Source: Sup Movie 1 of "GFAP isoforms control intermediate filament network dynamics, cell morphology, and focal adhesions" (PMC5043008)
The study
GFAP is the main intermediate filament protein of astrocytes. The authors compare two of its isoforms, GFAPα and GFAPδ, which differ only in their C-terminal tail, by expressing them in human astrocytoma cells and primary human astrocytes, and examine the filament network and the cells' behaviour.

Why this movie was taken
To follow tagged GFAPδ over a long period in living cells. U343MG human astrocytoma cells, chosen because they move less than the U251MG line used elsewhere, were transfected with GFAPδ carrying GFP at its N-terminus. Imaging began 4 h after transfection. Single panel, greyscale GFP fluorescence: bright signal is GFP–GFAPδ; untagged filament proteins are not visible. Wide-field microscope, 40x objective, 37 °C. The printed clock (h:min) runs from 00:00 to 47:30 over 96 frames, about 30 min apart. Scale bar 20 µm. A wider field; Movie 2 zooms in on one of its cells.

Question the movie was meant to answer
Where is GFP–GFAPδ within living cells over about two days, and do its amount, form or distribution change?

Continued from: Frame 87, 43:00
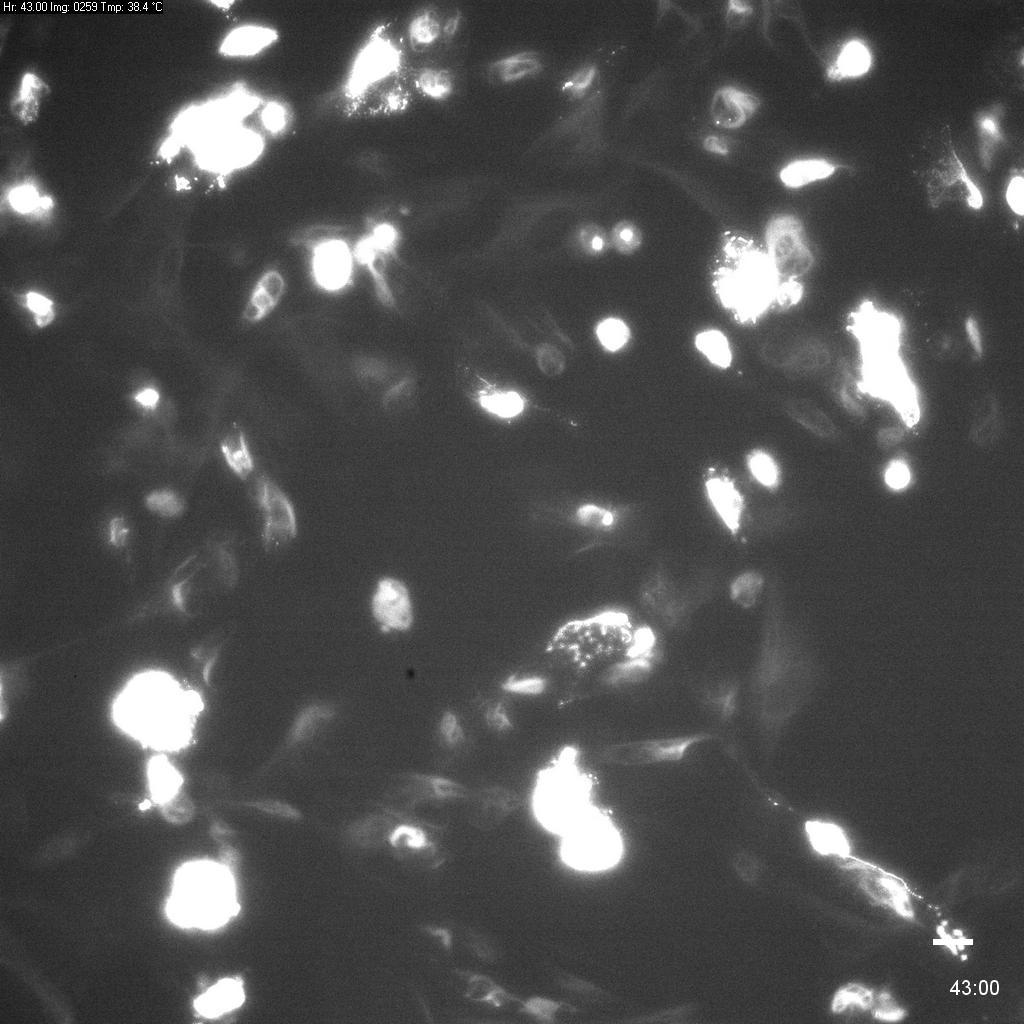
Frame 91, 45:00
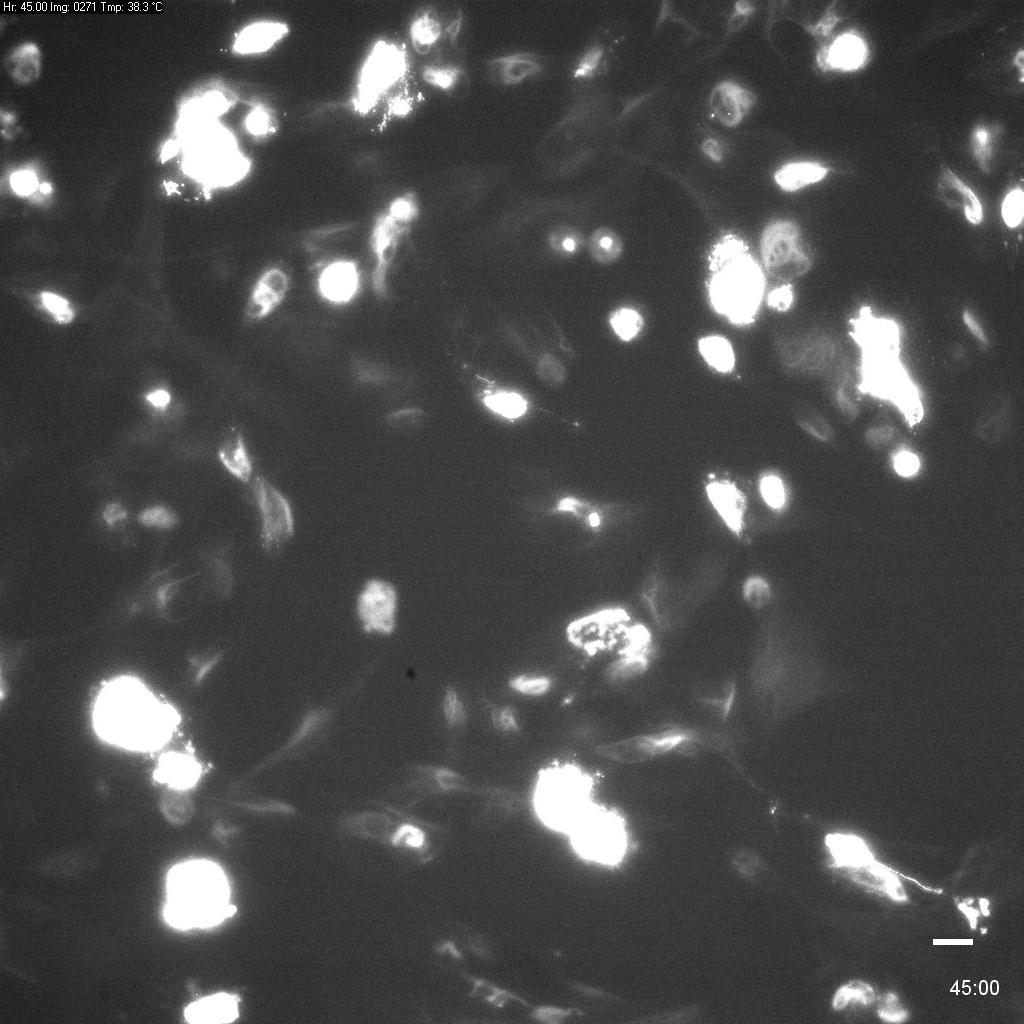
Condensation of GFP–GFAPδ continues mainly by particles joining. In the punctate cell above the lower-centre double mass, discrete puncta stay separate until about 44:00, then merge by 45:00 into thick, irregular clumps around darker gaps. The right-hand punctate mass also draws in most of its particles and becomes smoother. At lower right, scattered fragments become fewer, larger pieces, while the thread leading toward them persists.

Beside the sphere formed from the ring cell, the knobbed cell stretches and dims by 44:00–44:30, with a smooth bright body at its far end. Its trailing strands and dark hole were already there before 43:00, so this is probably a condensed cell being pulled longer, or leaving an overlapping neighbour, rather than a network rebuilding.

The upper-right mesh narrows into looped strands, continuing its collapse, whereas the upper ring of the neighbouring cage stays open above the compact knob. The upper-centre neighbours each keep one compact spot and stay round without respreading, consistent with a stable contracted state.

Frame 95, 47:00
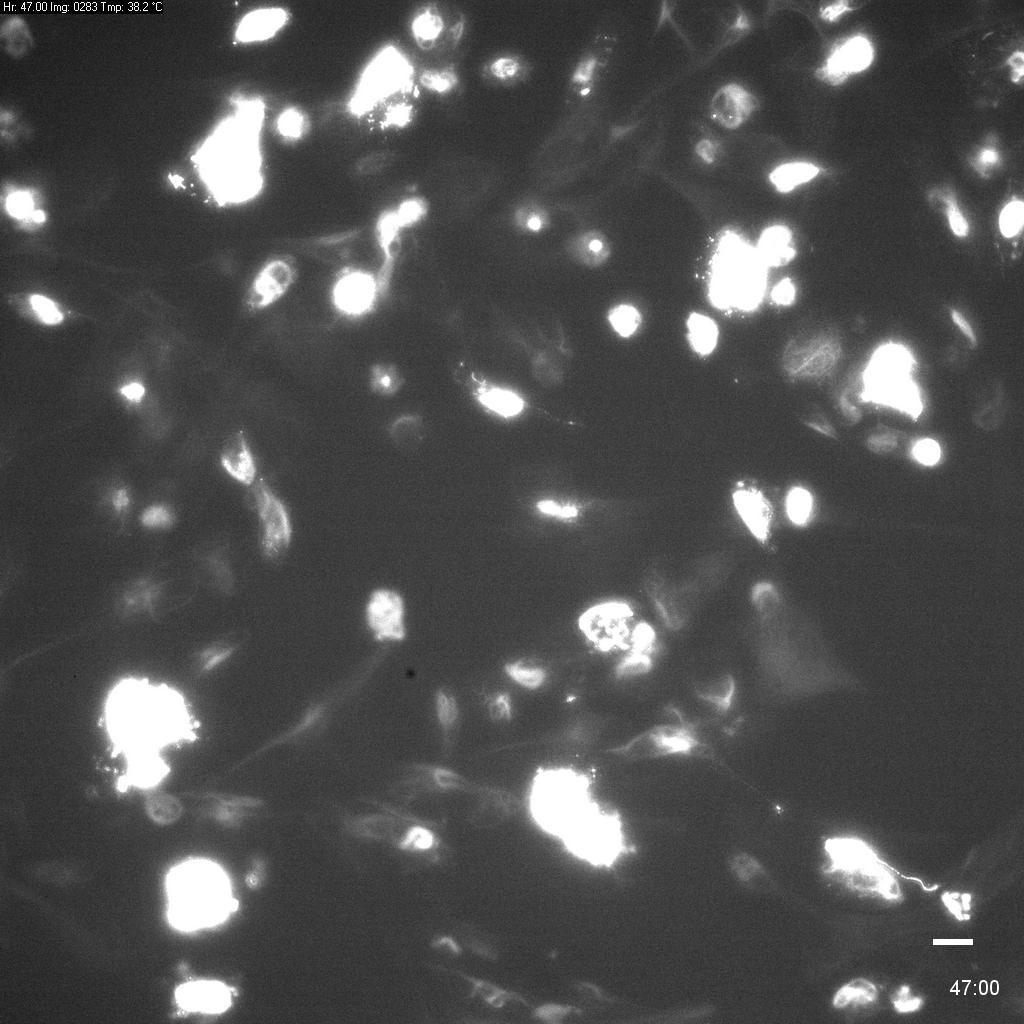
Collapse of GFP–GFAPδ networks now overtakes the remaining upper ring of the right-hand open cage. It turns into a bright, compact body between 45:30 and 46:00, beside the knob into which the lower loops collapsed by 43:00. Its brightening probably reflects concentration of existing protein, since synthesis would be slower, though whole-cell rounding could contribute.

A hazy mid-left cell similarly becomes a bright spot by 46:30, surrounded by faint lobes at 47:00, again with little protein. It repeats what the two upper-centre cells did: a dim cell rounds up, probably with blebbing, and its protein ends as a single compact spot. Those two cells have since drifted apart, each still round with its spot.

The stretched, knobbed cell beside the smooth sphere brightens again from 45:30 and keeps its hole and tail. The tall right-hand column also shortens abruptly after 46:30, probably as the cell contracts.

Meanwhile, a dim cell beside that column resolves haze into a fine filament mesh. Even after almost two days, cells can therefore still incorporate GFP–GFAPδ into filaments.

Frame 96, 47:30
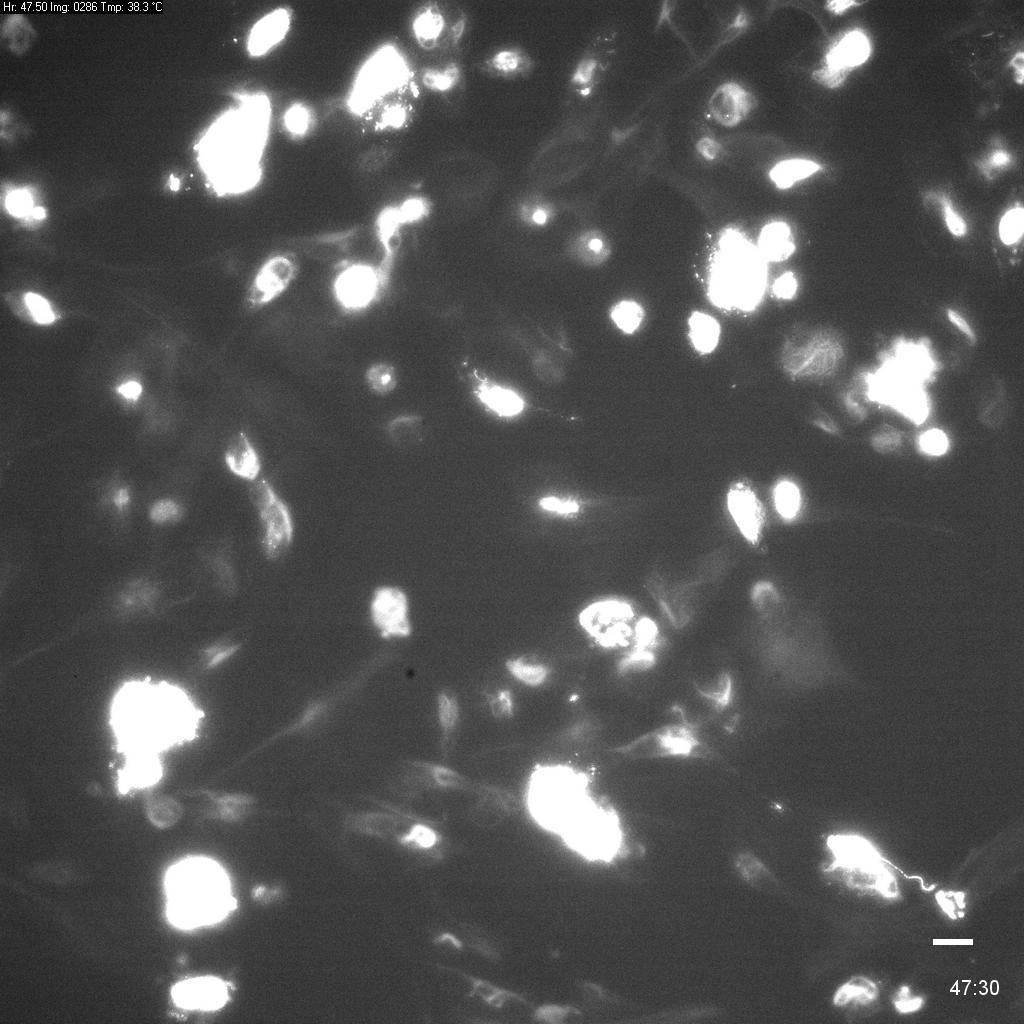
The brightest right-hand cell now appears to be blebbing rather than only rearranging its GFP–GFAPδ. The column that shortened by 47:00 breaks into a lobed, knobbly outline within this half hour, which supports whole-cell contraction. Cell death is a likely cause, though no death marker is present and saturation hides the filaments inside. Its dim neighbour keeps a fine mesh, with individual strands now clearer, so extended filaments and condensed protein still coexist in adjacent cells.

The mid-left cell loses its faint lobes and becomes a rounded haze around the same bright spot. Reversible blebs fit this better than fragmentation.

Most other cells change little. Over the whole movie, GFP–GFAPδ accumulates mainly in the cytoplasm and enters networks or forms particles, and in many cells these condense; two cells also hold an even signal in a nucleus-like oval. Higher expression probably favours condensation, but dim cells collapse too, so cell rounding or declining health must also be considered.

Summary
Astrocytoma cells build cytoplasmic intermediate filaments from subunits that exchange with a soluble pool, and newly made GFP–GFAPδ enters this system. At 00:00 no signal is detectable; haze appears around 02:30, and cells then switch on at different times. By 05:00 the first expressers already hold compact masses, while others show long strands. By 17:30 perinuclear rings, meshes, bundles, puncta and dense bodies coexist.

Two routes lead to condensation. In some cells puncta form and join a mass (13:30–17:30); in others an extended network gathers inward (the upper perinuclear ring at 27:30–29:00, a fine strand array at 35:00–36:00). Some bright cells instead fill in without shrinking (30:00–34:00), so saturation alone can look like condensation. From 34:00 to 47:30 masses often absorb their puncta, and long-lasting networks finally contract, including both parts of the right-hand open cage (42:30–43:00 and 45:30–46:00). Late expressers still build fine meshes at 47:30. High expression probably favours condensation: other work finds a limit to how much GFAPδ a network can take up, with occasional collapse in a glioma clone that has the highest GFAPδ proportion [PMC8748899]. However, dim cells also collapse, and rounding and bleb-like lobes suggest that contraction or failing health contributes.

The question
The movie answers it partly. GFP–GFAPδ lies mainly in the cytoplasm, often around nucleus-sized dark spaces, as haze, filament networks, puncta and compact masses; two cells also show an even signal in a nucleus-like oval. Its amount rises overall from none detectable at 00:00, through mixed forms at 17:30, to many saturated cells at 34:00 and 47:30. In many cells its distribution shifts from extended to condensed, most clearly at 27:30–29:00, 35:00–36:00 and 45:30–46:00; fine meshes at 41:30 and 47:30 show this is not universal or synchronous. Saturation prevents measuring late amounts. Without a GFP–GFAPα control, untagged partners or a viability marker, the movie cannot assign the collapse to the δ tail rather than to the tag, overexpression or dying cells. The tag matters: N-terminally tagged vimentin forms globules alone but joins existing filaments, giving a less stable network [PMC9181571].

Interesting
First, a dim cell's fine strand array becomes a small bright sphere between 35:00 and 36:00. Its area halves while its total signal, rising until then, stays level, so existing protein is concentrated. Cell contraction may drag filaments inward, or network collapse may trigger rounding. I am confident of the compaction, not its cause. Membrane, actin and caspase reporters, with myosin inhibition, would show which comes first.

Second, puncta coalesce into larger clumps (left-hand bright cell, 36:00–40:00; above the lower-centre mass, 43:00–45:00), and files of particles line the processes of the former ring cell from 27:00 before that cell becomes one sphere at 43:00. They could be short filament precursors or aggregates, perhaps carried by motors. I am fairly confident of the joining, not of the direction of travel. Faster imaging, photobleaching, microtubule depolymerisation and electron microscopy would distinguish these.

Third, two cells fill a smooth oval, brighter than their cytoplasm and containing a nucleolus-like dark spot: a left-hand cell from 13:30 and a mid-field cell from about 15:30, which contracts at 41:30–42:30. The signal is probably in the nucleus. An intact fusion should be too large to diffuse in easily, so a GFP-bearing fragment is one guess; caspase 6 can cut GFAP into an N-terminal piece that promotes aggregation [PMC3833455]. My confidence in the nuclear position is moderate, in the cause low. A DNA stain, a GFP blot and caspase inhibition would test this.

